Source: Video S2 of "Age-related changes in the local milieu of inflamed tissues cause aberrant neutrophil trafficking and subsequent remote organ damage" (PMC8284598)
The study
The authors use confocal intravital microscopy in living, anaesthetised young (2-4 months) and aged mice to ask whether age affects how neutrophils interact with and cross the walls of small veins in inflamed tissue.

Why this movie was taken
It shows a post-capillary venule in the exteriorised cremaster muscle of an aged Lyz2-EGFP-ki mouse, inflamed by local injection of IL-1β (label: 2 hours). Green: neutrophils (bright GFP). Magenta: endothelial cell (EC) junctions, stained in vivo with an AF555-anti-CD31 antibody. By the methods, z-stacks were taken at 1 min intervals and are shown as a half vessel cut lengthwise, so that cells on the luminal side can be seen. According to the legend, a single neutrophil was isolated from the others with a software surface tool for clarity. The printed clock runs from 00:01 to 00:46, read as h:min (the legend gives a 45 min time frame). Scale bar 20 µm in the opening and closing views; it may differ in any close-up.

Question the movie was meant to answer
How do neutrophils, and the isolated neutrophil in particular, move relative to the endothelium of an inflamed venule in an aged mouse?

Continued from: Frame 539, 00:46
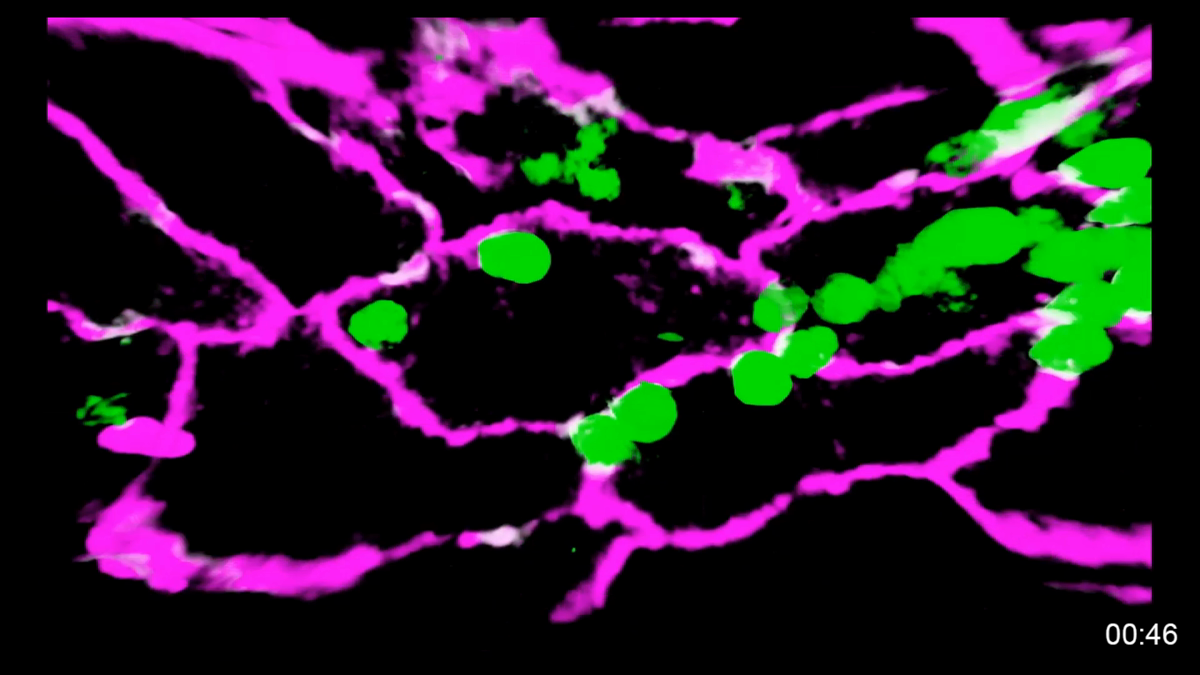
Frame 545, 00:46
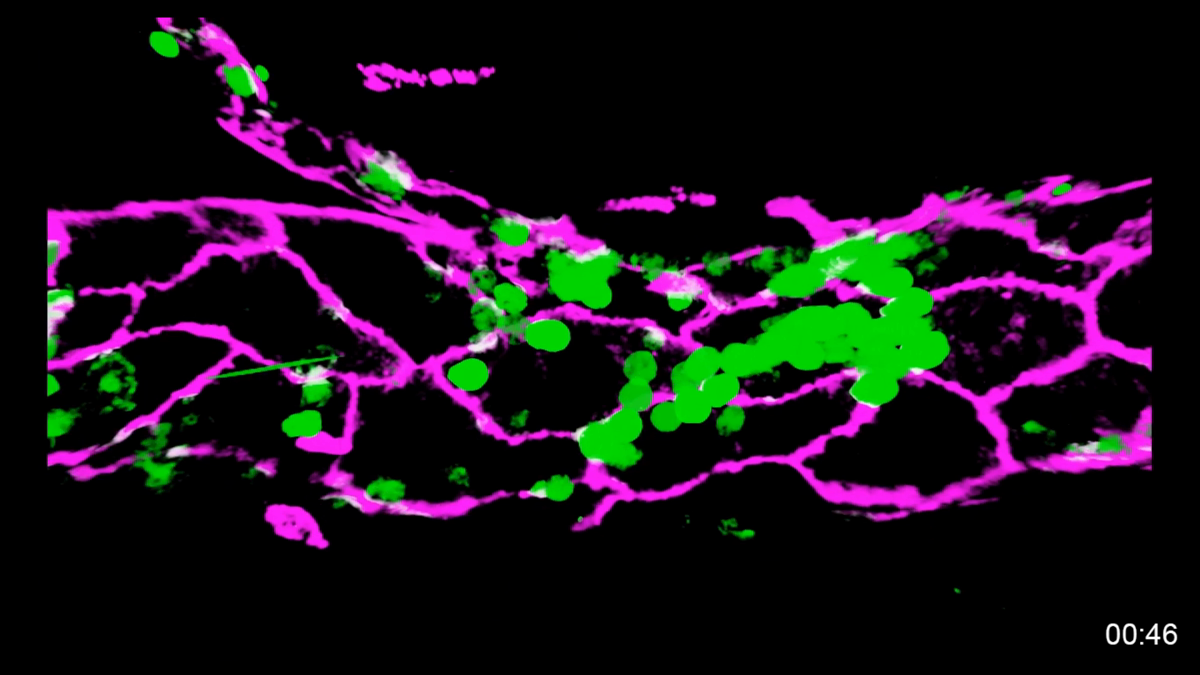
The neutrophils and endothelium are still at the same instant, 00:46, so there is no new crawling, crossing or detachment. As the view widens, more neutrophils fade in where they lie, some passing through a half-transparent stage, including a chain beside the isolated cell's corner. This is hidden cells being restored, not recruitment.

Neutrophils crowd several joining borders in one stretch, forming a continuous mass. Locally higher adhesion molecules or junction-held chemokine could cause this, as could slower flow or neutrophil-to-neutrophil signalling. The apparent emptiness of other stretches cannot be trusted yet, because cells there are still being restored. CD31-marked borders stay continuous around the endothelial cells that are clear of neutrophils, arguing against general loss of junctions. Few GFP-positive cells lie clearly outside the wall so far, but the cut-open, depth-compressed view may omit or hide others.

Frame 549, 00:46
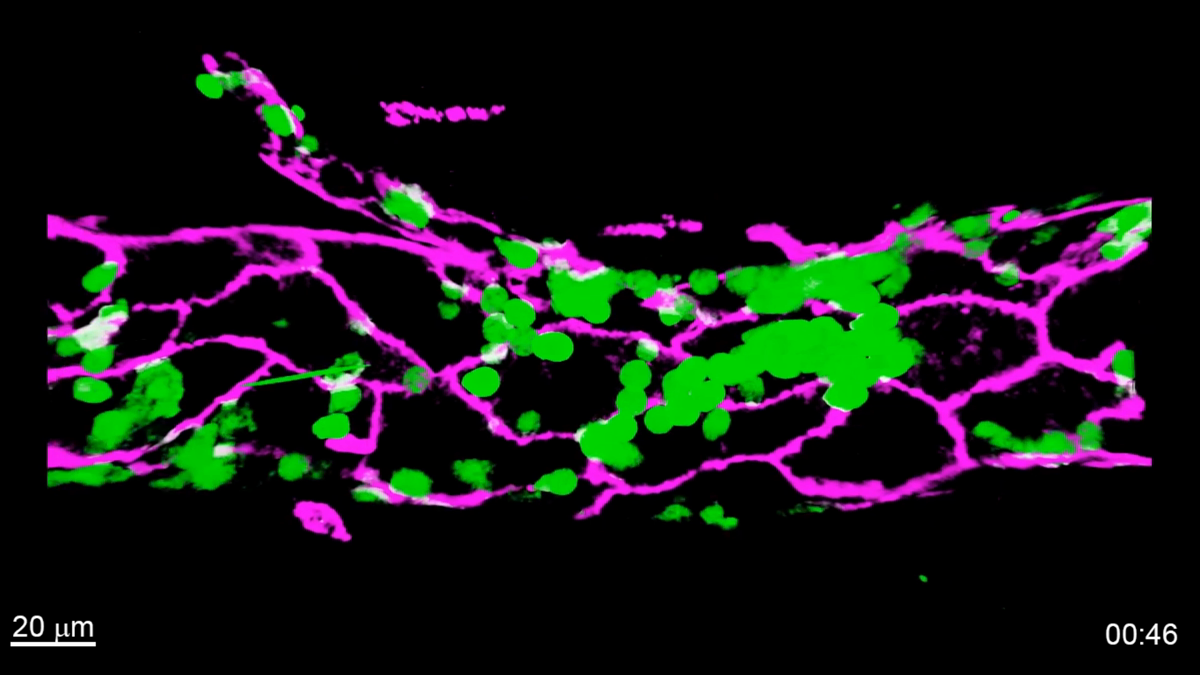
The neutrophils have gathered: with the display nearly restored, one dense mass along joining endothelial borders is about twice the area of the largest continuous patch at 00:01, while total visible GFP is somewhat lower. The cells now filling in are still at 00:46, so their appearance is display restoration, but the difference from 00:01 is a real change during the recording. It could reflect neutrophils attracting one another or a local adhesive or chemokine bias; display settings may exaggerate how fully cells merge.

Other neutrophils remain more scattered toward the end near the side branch, and several lie along or just beyond the outer wall. Near that end, two irregular GFP-positive bodies reach about 18-20 µm, roughly twice a rounded neutrophil. They may be spread macrophages, which also express Lyz2-EGFP, or neutrophils packed together.

CD31-marked borders remain largely continuous, so the reversal took place in a wall still organised into junctions. The isolated cell shows that entry need not lead to exit, but one cell in one aged venule cannot show that age caused this.

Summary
In an inflamed venule, endothelial cells capture neutrophils, which normally exit one-way through junctions, guided by chemokines (PMC6303217). Here many neutrophils were attached by 00:01. One sat rounded, about 9 µm across, on a multicellular endothelial corner. It formed a cap by 00:05 and by 00:08 had pushed a broad lobe along one border while its luminal body shrank to about 6 µm. It straddled a pore about 3-4 µm across in the CD31 border. It then spread within the junction without leaving, probing a second border at 00:12-00:20. Rotated views at 00:24 showed bare GFP on the tissue-facing side, while other parts remained luminal. It then reversed: within about six stacks most of its volume was back in a luminal body over 9 µm across (00:26), still tethered. It re-entered and withdrew twice (lobes at 00:33-00:35 and, more weakly, 00:39). The tether disappears at 00:43, but a straight cut edge makes full release uncertain. Actin-driven extension and actomyosin contraction probably powered these moves. Surrounding junctions stayed largely continuous, so the opening was local. The image is held at about 00:08-00:11, 00:20-00:24 and 00:43-00:46, so apparent stillness then is not evidence of arrest.

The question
The movie answers this partly. The isolated neutrophil enters a junction from the lumen, gets part of its body beneath the endothelium, then returns instead of completing its exit. The clearest frames are 00:08-00:11 (entry and pore), 00:24 (bare GFP on the tissue-facing side) and 00:26-00:30 (luminal body with tether). The whole cell was never seen outside the lumen, so the event resembles the "aborted" crossing described in other work (PMC6303217) as much as a return from the tissue. Direction in face-on views relies partly on the authors' labels. The other neutrophils were hidden for most of the sequence, so their routes and the frequency of reversal are unknown. In the study's companion movie of a young venule, one neutrophil also enters at a corner but passes through whole and crawls away beneath the endothelium. One cell from each age cannot attribute reversal to age.

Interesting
1. Neutrophils are more clustered at 00:46 than at 00:01: the largest continuous GFP-positive patch roughly doubles, from about 725 to 1,390 µm², while total visible GFP area falls slightly. This could be intraluminal swarming or a local chemokine hotspot. Moderately sure of the redistribution, not of its cause. Test: track all cells, with LTB4-receptor blockade and junctional chemokine staining.

2. The neutrophil's luminal body cycles through about 9, 7, 9, 8 and 9 µm before the end, suggesting conflicting guidance or a rear that cannot let go, rather than a simple turn-around. In TNF-inflamed venules, blocking CXCL2, or losing the ACKR1 that holds it at junctions, makes neutrophils enter and then retract (PMC6303217). Fairly sure of the oscillation, unsure of mechanism. Test: faster imaging with actin and myosin reporters, and junctional CXCL2 and ACKR1 staining in aged venules.

3. A GFP-positive body occupies the same corner at 00:46, so one pore may serve successive neutrophils, and a cell behind could hinder or displace another. Low confidence, because the isolated cell loses nearly a quarter of its visible area along a straight edge facing that body, as a software split would produce. Test: reanalyse the raw z-stacks, label neutrophils in several fluorophores and map crossings per corner.

